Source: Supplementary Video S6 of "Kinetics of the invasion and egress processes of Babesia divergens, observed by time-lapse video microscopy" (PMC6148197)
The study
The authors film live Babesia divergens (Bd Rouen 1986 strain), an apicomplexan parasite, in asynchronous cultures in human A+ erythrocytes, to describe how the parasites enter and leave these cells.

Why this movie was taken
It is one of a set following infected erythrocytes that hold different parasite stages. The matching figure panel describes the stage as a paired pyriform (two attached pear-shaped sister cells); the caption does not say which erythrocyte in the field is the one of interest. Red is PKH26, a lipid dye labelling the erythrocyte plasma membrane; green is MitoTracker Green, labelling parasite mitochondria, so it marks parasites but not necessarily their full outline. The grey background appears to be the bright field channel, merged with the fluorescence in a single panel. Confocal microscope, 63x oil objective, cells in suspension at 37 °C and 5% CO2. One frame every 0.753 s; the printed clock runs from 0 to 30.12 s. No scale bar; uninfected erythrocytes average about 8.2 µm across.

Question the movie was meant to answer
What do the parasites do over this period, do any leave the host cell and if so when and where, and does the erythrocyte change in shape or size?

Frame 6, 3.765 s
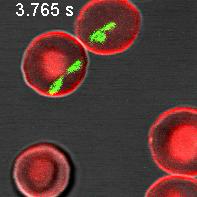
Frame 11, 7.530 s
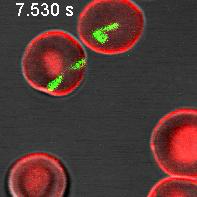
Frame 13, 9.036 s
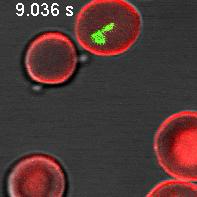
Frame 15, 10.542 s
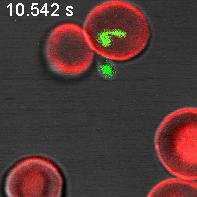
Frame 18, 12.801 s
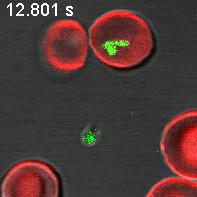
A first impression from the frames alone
The 'shrinking' of the host may be swelling to a sphere at constant membrane area. The host loses its dimple patch in frame 12 and is round in frame 13, with its diameter down to about 0.8 of the start. A normal discocyte of about 8.2 µm has roughly 135 µm² of membrane, and a sphere of that area is about 6.5 µm across, the measured end size. The smaller outline may therefore not be a contraction. The cell may gain water and volume at fixed area within about 1.5 s, then leak and become floppy. This would answer the question left open in the summary, why the host shrinks while leaking. It also raises the possibility that membrane tension helps to expel the sisters. The bright-field lightening could then begin partly as dilution. The scale is approximate, and the host's real area after parasite growth is unknown.

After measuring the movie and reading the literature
Host red cell rounds up as Babesia escapes
In five of six movies of Babesia divergens leaving a red blood cell, the cell's outline got smaller around the time of escape, and in the two best cases it changed from a disc to a small, round, probably taller cell; whether it took in water at a fixed membrane area was not measured.

The swelling proposed here was not tested: no movie gives height, volume or permeability. What is seen is a shape change. As the two sister parasites leave, their red cell goes in about 1.5 s from a dimpled disc to a smaller, almost circular cell. The outline is steady to frame 10, then reaches 0.75 of its size at frame 13 by the rim peak, or 0.79 by the outer edge. The dimple signal falls from 156 to 20; the infected neighbour is unchanged to frame 13. The first reader's observation is real.

A fall in outline occurs in 5 of 6 movies measured, this one included. S11 shrinks to about 0.76, S8 to 0.86, S13 to 0.84 before partly recovering, and S4 to 0.83 before leaving focus; S3 hardly shrinks.

Is this contraction or rounding? A cell losing volume should thin, but here and in S11 the central membranes leave the focal section, as expected if the cell grows taller. In S11 the host shrinks while its interior stays dark, then keeps its size while it fades; S8 also reaches its minimum before fading. In the main movie shrinking and fading overlap. Escape has no fixed order: parasites are still inside the rounded cell in S11, S13 and S3, whereas in S8 the first is already out. This does not support tension as the expelling force.

The numbers do not establish constant area. From assumed discocyte dimensions, a constant-area sphere would have 0.80-0.84 of the starting diameter and a constant-volume sphere 0.68-0.72. Main frame 13 and S11, at 0.75-0.79, lie between. Against the idea, the main-movie ghost later falls to 0.63-0.66 by rim peak, though blurred, while S8, S13 and the paper's mean of about 0.87 lie at or above the constant-area value, so they are not simple spheres of unchanged area. I give a net volume gain in the two best cells even odds.

The source paper reports the smaller diameter and calls it contraction; Fig. 4a shows the round cell without comment. The nearest paper opened, PMC12872469, reports that B. divergens hosts round up, with reduced diameter under cytochalasin D, and attributes rounding to permeabilization. The phenomenon is already known. What is left is an area/volume estimate from two cells and the shrink-then-fade order in S11 and S8. Fast volumetric membrane imaging with haemoglobin and small-dye tracers, with and without an osmotic protectant, would decide it.

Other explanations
1) Rounding at about constant volume with membrane loss or internalisation (about 30%): predicts 0.68-0.72. For: main f14-17 at 0.68-0.71, and membrane invaginations in the paper. Against: the S11 plateau at 0.75-0.80; no shed membrane seen by eye. Rim PKH26 per unit length is inconclusive (S11 about 650 to 550-600; main 636-659, then 700-915). 2) Contraction with volume loss (about 15%): for, main f18-24 at 0.63-0.66 and some lightening during the fall; against, dimple loss and S11's late fading. 3) Tilt or edge-on view (under 3%): the outline is round. 4) Focus shift (under 5% for f11-13): sharp rim, unchanged neighbour; it probably contributes after f14, so later sizes are not safe evidence for any model. 5) Fading begins as dilution: not supported. A taller sphere with the same haemoglobin should not look lighter by absorption, but refraction prevents a firm test.

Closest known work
Nearest, opened by keyword passages: PMC12872469, B. divergens, Nat Microbiol 2026. The RBC 'rounds up' (2.6 ± 3 s, n = 17); permeabilization 'probably causes rounding'; permeabilization to escape 1 ± 2.4 s (n = 28); with cytochalasin D the RBC rapidly shows a reduced diameter, becomes round and is infiltrated by phalloidin, without escape. Same: reduced diameter, rounding, suspected cause. Differs: egress induced with 8-Br-cGMP; no area/volume or osmotic account in passages found. Left as new: the area/volume estimate (2 cells) and shrinkage before fading (S11, S8). PMC10002801, its preprint: abstract only. PMC5824807 (opened): RBC swelling is the first phase of P. berghei gametocyte egress. PMC3564835 (opened): P. falciparum vacuole swelling with shrinking host cytoplasm and osmotic sensitivity; B. divergens lacks a PVM. PMC8778525 (abstract only): a pore-forming toxin swells erythrocytes before haemolysis.

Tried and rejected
First ellipse tracker gave larger residuals, replaced by one with outlier rejection. Rim dye per unit length as a test of area: inconclusive. Total red in the section as a measure of membrane: not used, because one optical section depends on shape. Bright field as a haemoglobin count: not used, because refraction contributes. S4 after f13: the tracker locked onto debris. S3 bright field reverses sign with focus; S13 has little contrast (-1 to -7), and its darkest values come during the fall; neither was used for ordering. Searches for Babesia host swelling and the disc-to-sphere transition gave no closer match. No calls remained for further measurements at the final check.

